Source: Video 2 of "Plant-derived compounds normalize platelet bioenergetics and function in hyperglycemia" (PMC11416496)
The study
The authors take platelets from healthy human volunteers, expose them to normal or high glucose and to plant polyphenols, and test platelet energy metabolism, procoagulant platelets and clot structure in vitro.

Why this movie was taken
It belongs to a flow-chamber experiment at normal glucose (5 mM) comparing platelets with and without resveratrol. By its caption this is the resveratrol sample, but the wording for the two videos is muddled (both mention resveratrol), so the treatment is not fully certain. The methods give 20 µM resveratrol or buffer for 15 min; the caption says 20 mM. Platelets are stained with DIOC6(3) (green), mixed with washed red blood cells (no stain mentioned) to 40% hematocrit, and perfused through a collagen-coated microfluidic channel at 1500 s⁻¹. One section of the channel was recorded for 5 min. Single panel; no printed clock or scale bar is visible in the two frames seen; frame interval, scale and flow direction are not stated. Many frames are duplicates (about 453 distinct of 4524).

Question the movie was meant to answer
Do platelets deposit on the collagen surface under arterial shear, and how much, where and when?

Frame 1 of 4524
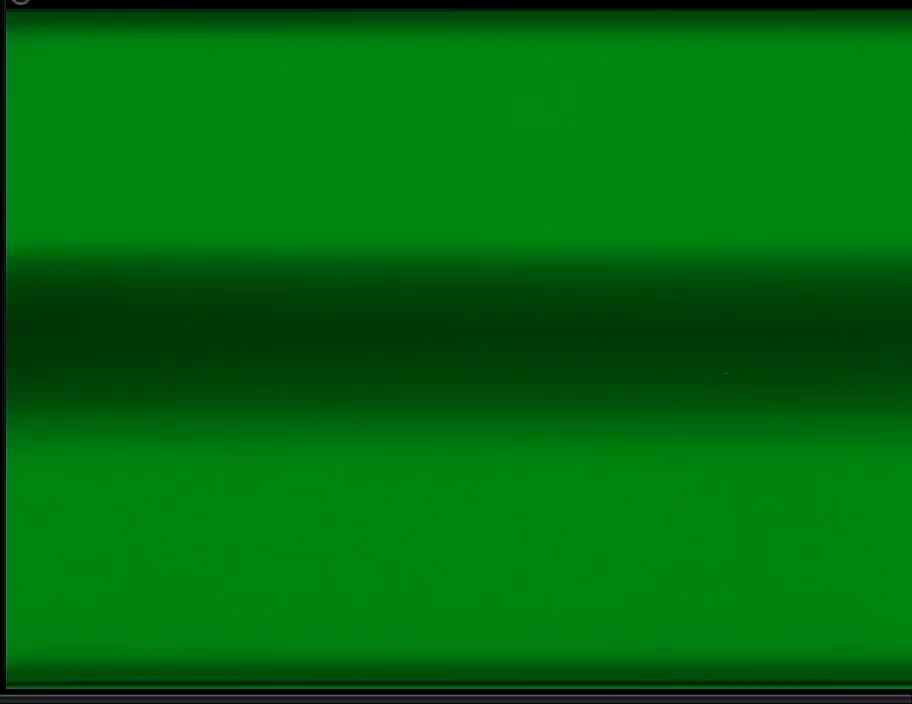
Platelets here meet collagen under arterial flow, a model of a vessel wall whose subendothelium has been exposed. DIOC6(3), a dye that enters membranes and energised mitochondria, marks the platelets, while unstained red cells fill 40% of the volume and, in flowing blood, push platelets toward the wall. From other work, capture at about 1500 s⁻¹ relies largely on GPIb gripping von Willebrand factor bound to collagen; its source in this suspension is not stated. GPVI and integrin α2β1 then signal and hold the cell, and released ADP and thromboxane activate αIIbβ3, so that platelets recruit one another into aggregates. Resveratrol, the probable treatment, could weaken these activation steps, and deposition tests the combined outcome.

At this moment platelets have formed no recognisable deposit on the collagen. The fluorescence is smooth and diffuse on both sides of a darker lengthwise band, without the bright grains or clumps that adherent platelets would make. The few pixel-sized specks sit at the same camera positions in the companion recording, so they are camera pixels and not cells. That recording also opens with a diffuse glow and a dark central band, so the band is probably part of the lumen, where incoming fluid has begun to replace dye-rich fluid. What fluid the glow marks is not stated, and it cannot be read as platelet coverage.

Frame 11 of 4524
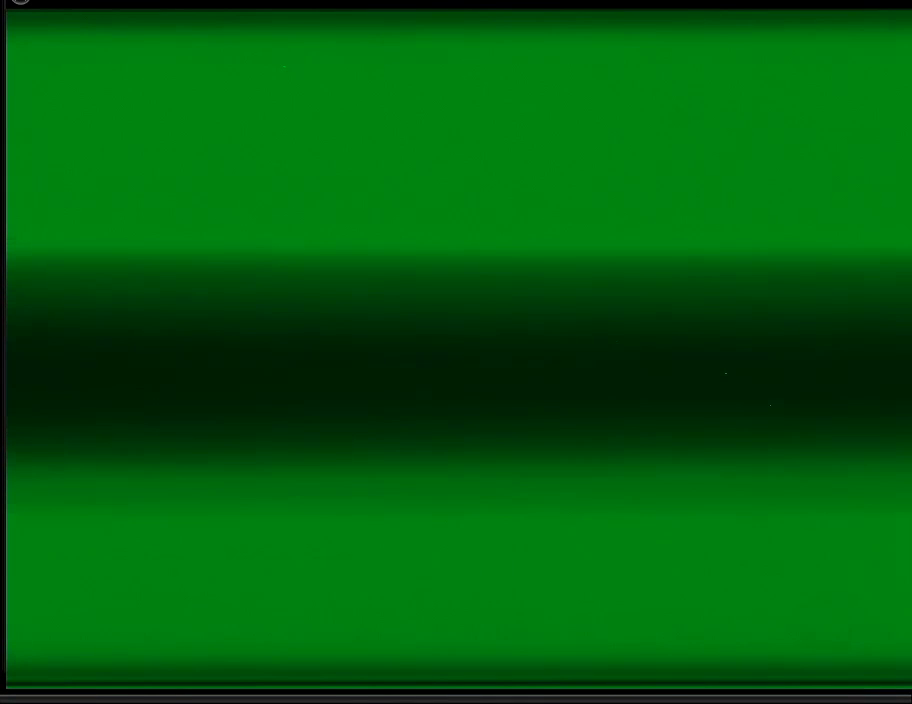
Platelets still show no deposit on the collagen: no new bright grains or clumps appear in the DIOC6(3) signal. At most about one distinct image step has passed, probably under a second if the file spans the five-minute recording, so little capture would be expected.

The dark band deepens and its lower edge shifts outward along the whole visible length at once, while the glow on either flank stays nearly as bright. A general drop in illumination or gain would dim the flanks too, and platelets attaching or washing away would change the signal in grains and patches. Fluid exchange fits better: laminar flow is fastest at mid-channel, so incoming fluid replaces or masks the dye-rich fluid there first, and at this shear it would probably cross the field between images without showing a front. The same outward clearing opens the companion recording, which also speaks against a chance flicker.

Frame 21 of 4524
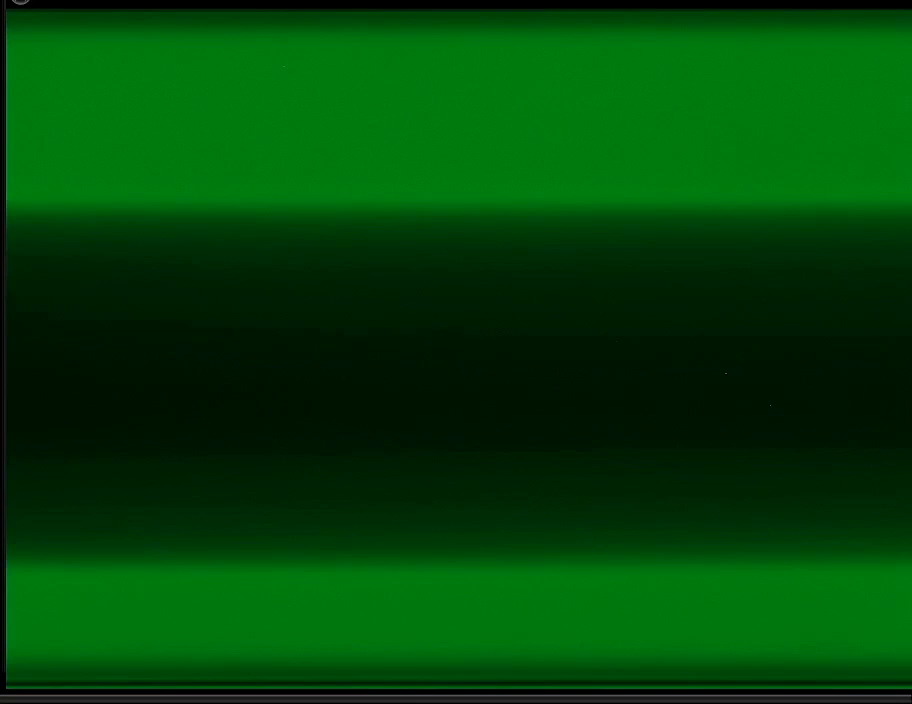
Platelets still leave no visible deposit: within the widened dark band, where bound cells should now stand out best, no new DIOC6(3)-bright grains or clumps appear. That argues against early adhesion being merely hidden by glow there, though the bright flanks could still mask single cells.

The diffuse fluorescence falls on both sides of the band along its whole visible length, again with the centre clearing well ahead of the flanks. Detaching platelets would leave gaps and patches, so this is a loss of background, and its spread outward from mid-channel is what replacement of fluid in laminar flow would produce. Whether the incoming fluid simply carries less free dye, or whether red cells arriving in the channel absorb the light, cannot be told here.

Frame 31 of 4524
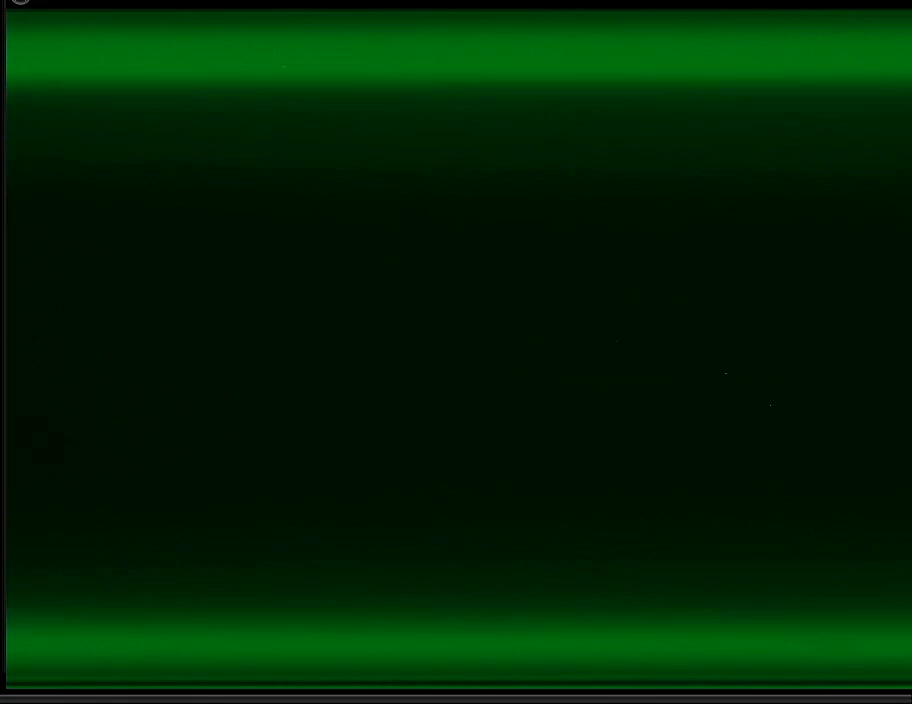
Platelets still form no recognisable deposit on the collagen; the dark, grain-free area now spans most of the field, so clumps of DIOC6(3)-bright cells could hardly be hidden there. One additional faint speck shows near the two fixed ones, but it is as sharp and as motionless as they are, so it is probably another camera pixel exposed by falling background and not a first captured platelet.

The diffuse fluorescence retreats toward both margins, first in a large step, then a smaller one, uniformly along the flow and farther on one side. Mid-channel is by now almost fully cleared while the margins still glow strongly, an order that fits laminar fluid exchange: flow is fastest at mid-channel and slowest at the side walls, so incoming red cells or less fluorescent fluid reach the centre first. The band is therefore lumen, and the glow that remains marks slow fluid near the walls.

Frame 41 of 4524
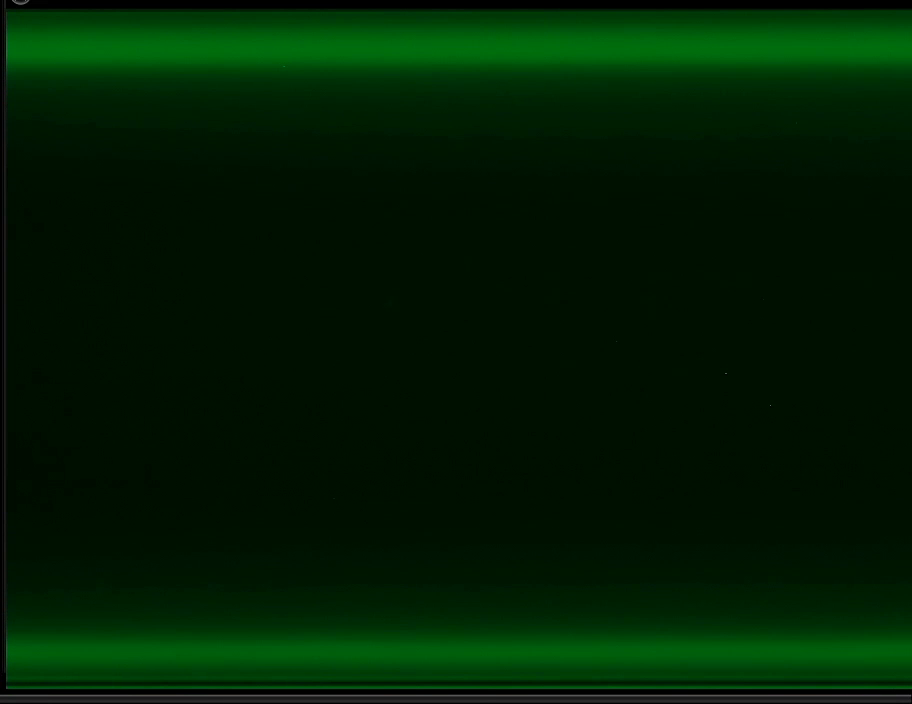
Platelets still have not built a deposit on the collagen. The area newly cleared of glow on both sides holds no DIOC6(3)-bright grains, so the retreating fluorescence was not hiding a layer of adherent cells there. If the file spans five minutes, only about three seconds have passed, too early to credit resveratrol for the bare surface.

The diffuse fluorescence draws further toward both margins, evenly along the flow, in a smaller shift than the earlier large step. The remaining margins stay about as bright as before, which a simple drop in exposure or gain would not produce unless that signal is saturated. This favours fluid exchange: incoming blood probably displaces or optically masks dye-containing fluid, leaving a slow layer near the side walls until last. The margins would then be residual fluid rather than bound platelets.

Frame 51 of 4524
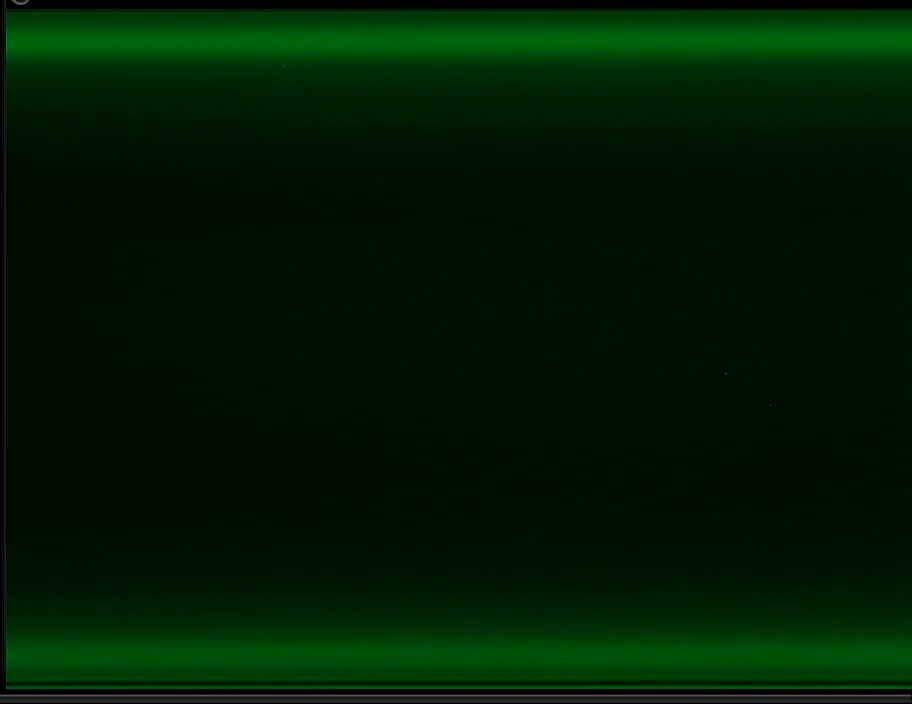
Platelets still leave the collagen bare of any visible deposit. No DIOC6(3)-bright grains appear in the open channel or in the strips newly freed of glow beside the margins, so adhesion has not detectably begun after roughly three to four seconds, if the file spans five minutes.

The diffuse fluorescence keeps thinning toward both margins, evenly along the flow, and the margins themselves now dim. Mid-channel, cleared earlier, hardly changes while this happens, so a general fall in exposure or gain is unlikely. Slow fluid near the side walls would be exchanged last, and this fits the final washing out or masking of dye-containing fluid there.

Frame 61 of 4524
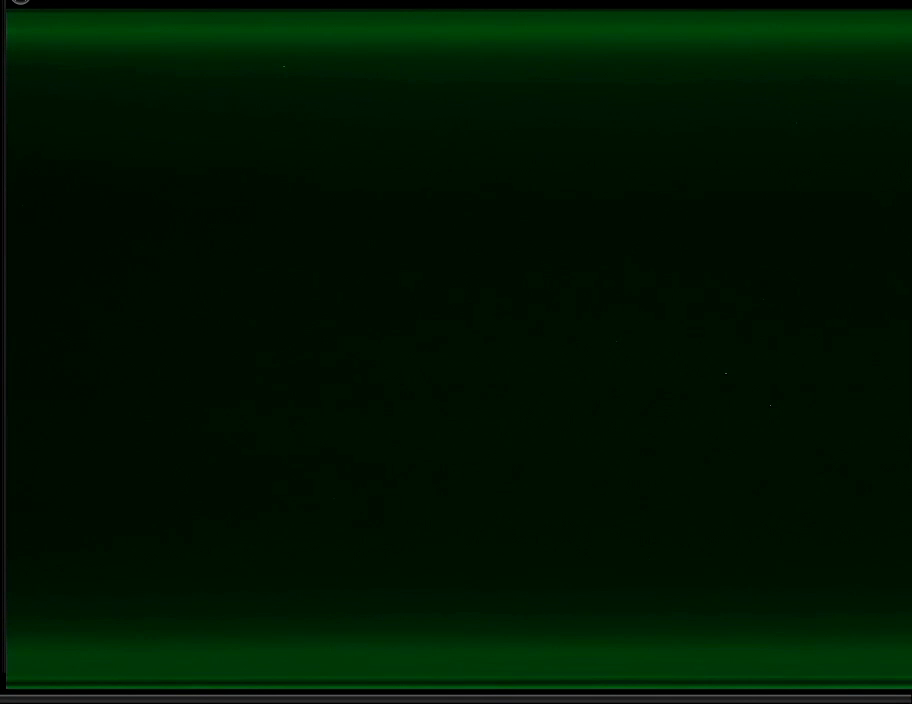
Platelets still add nothing visible to the collagen: about four seconds in, if the file spans five minutes, the channel holds no new DIOC6(3)-bright grains, even where the glow beside the margins has faded. The faint blocky mottling in mid-channel is no brighter than its surroundings and looks like video compression, so it should not be read as early adhesion.

The main change is in the margins, whose diffuse signal falls clearly in two successive steps, evenly along the flow, while the brighter margin also narrows toward its edge. Slow near-wall fluid is probably the last to be replaced, or masked by red cells, so flowing blood is likely to fill the whole width of the channel soon. Platelets can then meet collagen near the side walls as well as in mid-channel.

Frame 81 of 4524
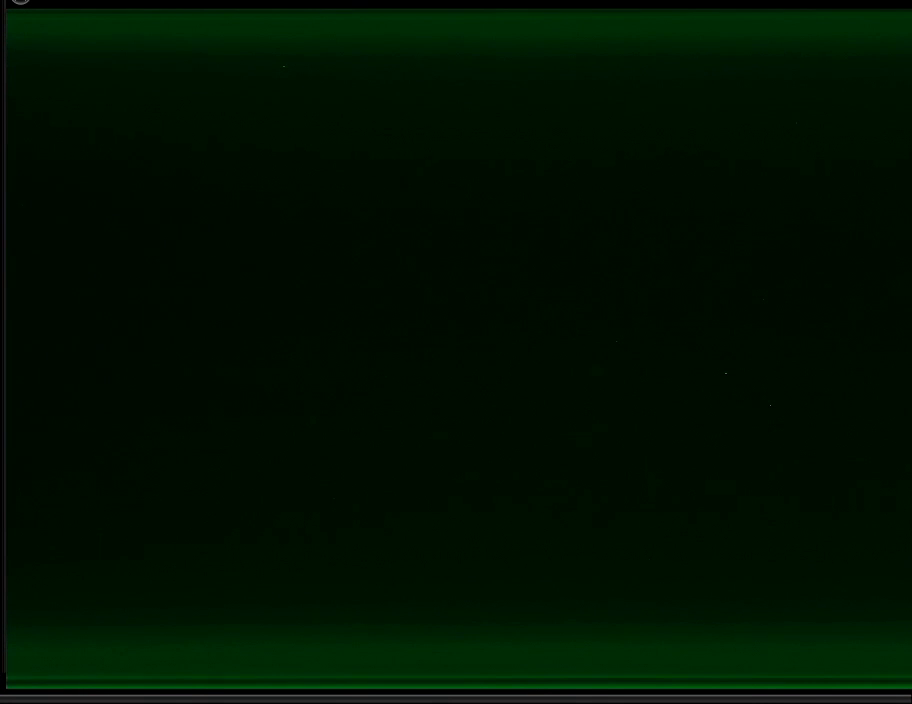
Platelets leave the collagen bare for nearly all of this interval, and only at its end does one faint, soft DIOC6(3)-bright spot appear in mid-channel, about five seconds in if the file spans five minutes. It may be the first platelet touching the surface, but a single dim view cannot show that it holds. From other work, collagen-bound platelets usually need tens of seconds to build aggregates, so the lack of clumps says little yet about resveratrol.

The diffuse signal in both margins falls again, mostly in one early step and then only slightly, evenly along the flow. A thin line at the outermost edge of one margin stays about as bright while the glow beside it fades. A uniform loss of excitation or gain should dim both, so this again favours clearance or masking of near-wall fluid, with the line probably dye held at the wall or light scattered by it.

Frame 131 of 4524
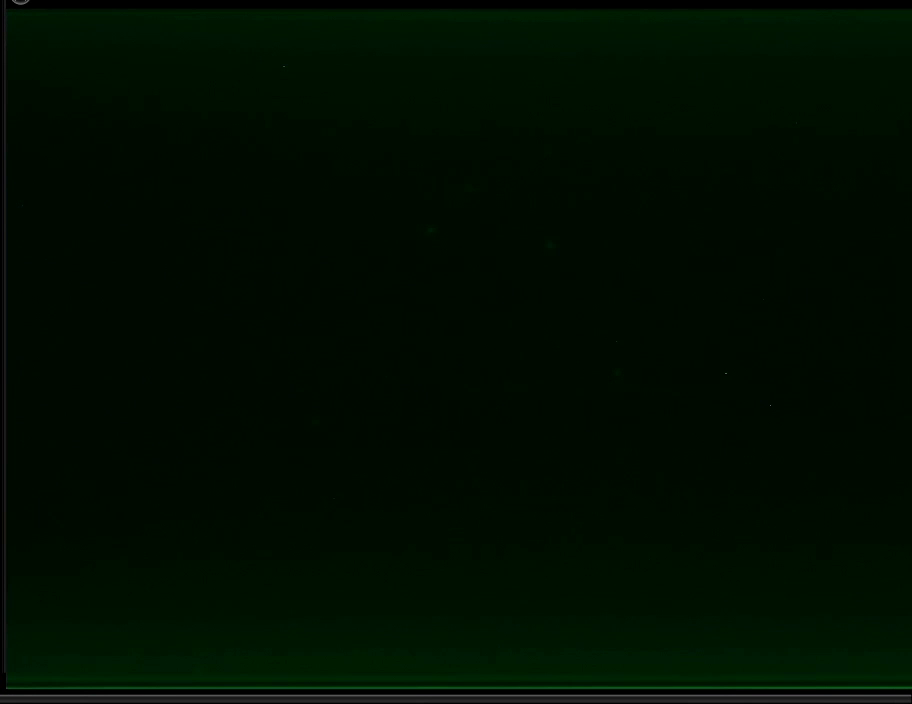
Platelets now make their first visible contacts with the collagen, most of them brief but one firmer. A faint DIOC6(3)-bright spot that appeared in mid-channel at the start of this interval creeps along the channel by about 2% of its visible length in roughly two seconds, then brightens and stands almost still for the rest of the interval. A second spot persists across two successive views, shifting a little in the same direction, and is gone by the current frame, when two more clear spots have just appeared elsewhere.

Freely carried cells at this shear would cross the field between images, so these lingering spots are cells held or slowed at the surface, and the shared direction of creep is probably downstream. In other flow studies, GPIb–von Willebrand factor bonds form and break quickly, letting platelets pause or creep until integrins secure them; slowing to a near halt fits that sequence, although no receptor is visible here. The newest spots have not yet shown that they stay.

These spots are broader than the fixed camera pixels. The margins keep fading gradually, and no aggregate has formed about nine seconds in, if the file spans five minutes.

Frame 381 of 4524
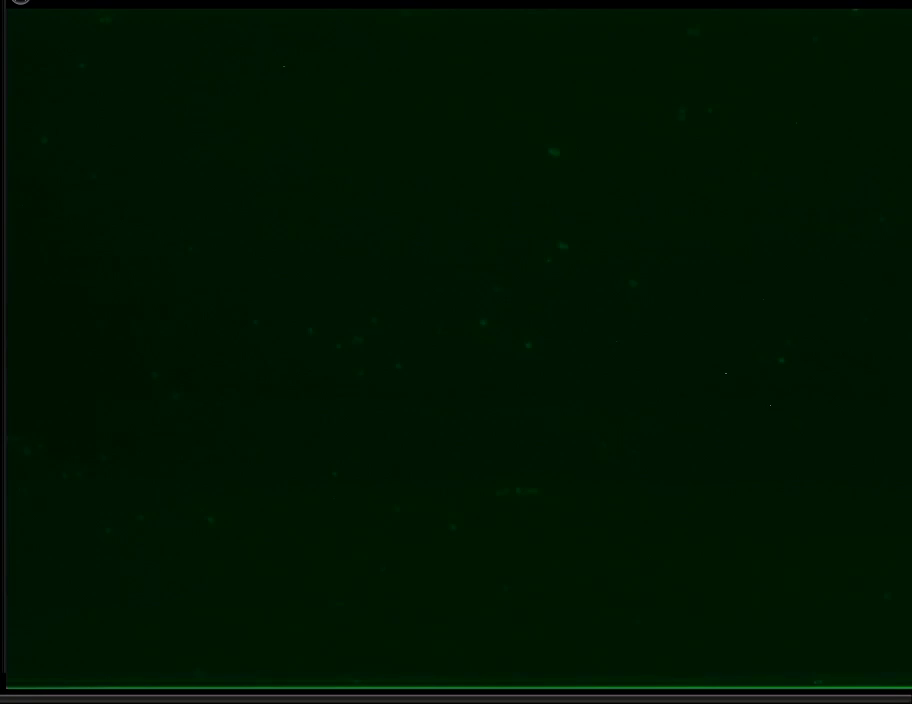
Platelets have moved from fleeting contacts to stable capture on the collagen, about 25 seconds in if the file spans five minutes. DIOC6(3)-bright grains have grown from two or three to a few dozen, scattered across the channel. One of the earlier two clear spots disappears; the other, or a close replacement, lies slightly farther along and then holds its place for most of the interval. Several later arrivals also stay put, while one bright grain vanishes soon after appearing. This mixture fits brief GPIb–von Willebrand factor tethering, with some platelets then probably secured by α2β1 and αIIbβ3.

Most grains remain separate, but a short row aligned along the channel appears in one flank. It could be platelets captured beside one another, or one cell or strand drawn out by flow; it is too small to call a thrombus.

The background becomes nearly even, then rises everywhere late in the interval, so general brightening should not be read as deposition; individual grains should.

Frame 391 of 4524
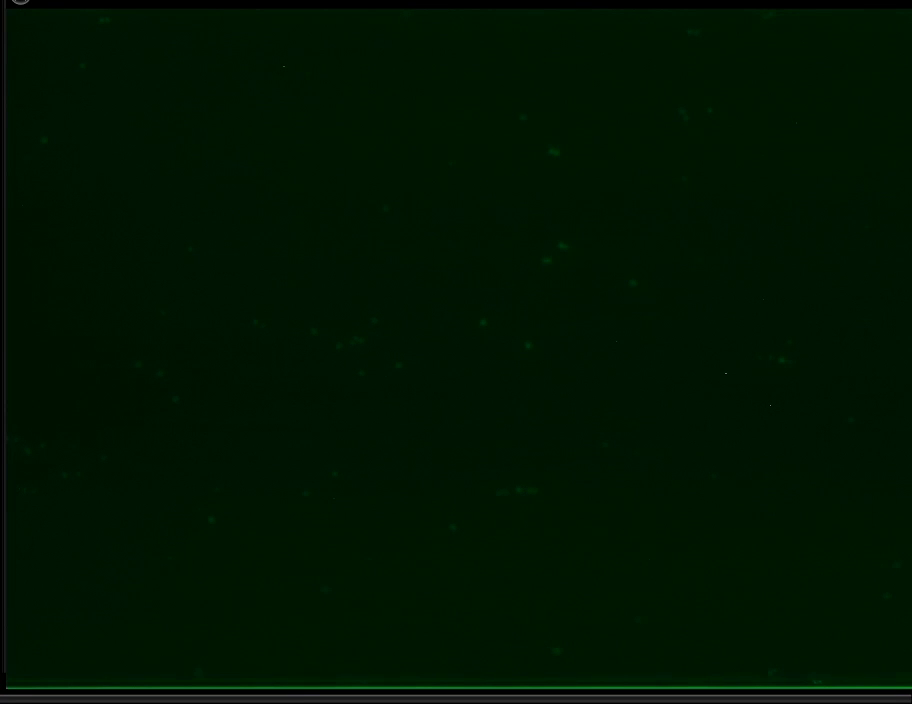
Platelets hold a roughly steady population on the collagen: within about one distinct image step, probably under a second if the file spans five minutes, the number of DIOC6(3)-bright grains stays near fifty. The brighter grains nearly all keep their positions, so the secured cells survive arterial shear. Several faint grains appear and others disappear, but the picture also sharpens again just after its brightening step, and some of the apparent newcomers were visible before that step. They cannot all be counted as captures. Real turnover of dim grains is still likely, through cells held only by short-lived GPIb–von Willebrand factor bonds.

A few grains sit slightly farther along the channel, all shifted the same way as the first creeping contacts. Nearly all grains that move do so in this direction, so it is probably downstream, with cells creeping before integrins arrest them.

The short row stays in place and looks like two or three separate spots, modestly favouring neighbouring cells over one drawn-out strand.

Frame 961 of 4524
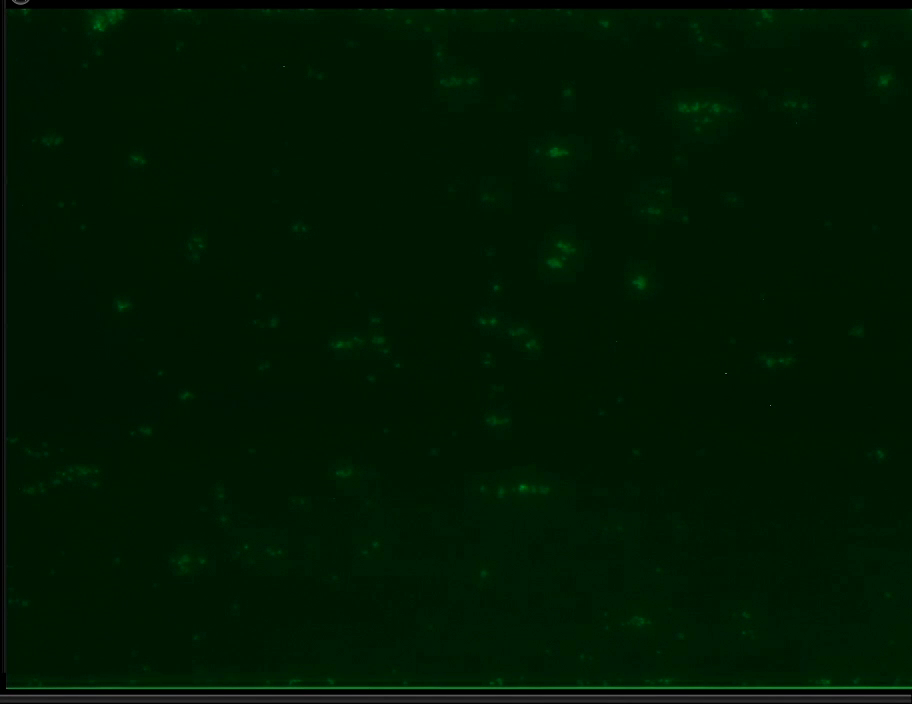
Platelets have shifted from mostly solitary capture to recruiting one another: about 64 seconds in, if the file spans five minutes, small aggregates stand on still largely bare collagen. Several early-held cells become founders, since their DIOC6(3) signal brightens and broadens in place, and a neighbouring pair enlarges until it nearly touches. The background stays dark, so this is added cells rather than general brightening. Growth is gradual; ADP, thromboxane and αIIbβ3 bridging probably drive it, though none is visible here.

Many clusters lie as beaded rows along the channel, and cells added beside existing grains land mostly on the side toward which early contacts crept, as capture in a founder's wake would predict. The first row gains spots at both ends, which supports separate platelets over a drawn-out strand. A loose file of several founders in mid-channel runs across the flow instead. Wake capture cannot explain it, so it may mark collagen lying that way.

Some grains still vanish and some clusters loosen, so adhesion remains partly reversible. In other work, 0.25 mM resveratrol halved thrombus formation on collagen and left mainly single platelets (PMC9026466). The treatment here, if resveratrol, was planned at a far lower dose and does not abolish recruitment.

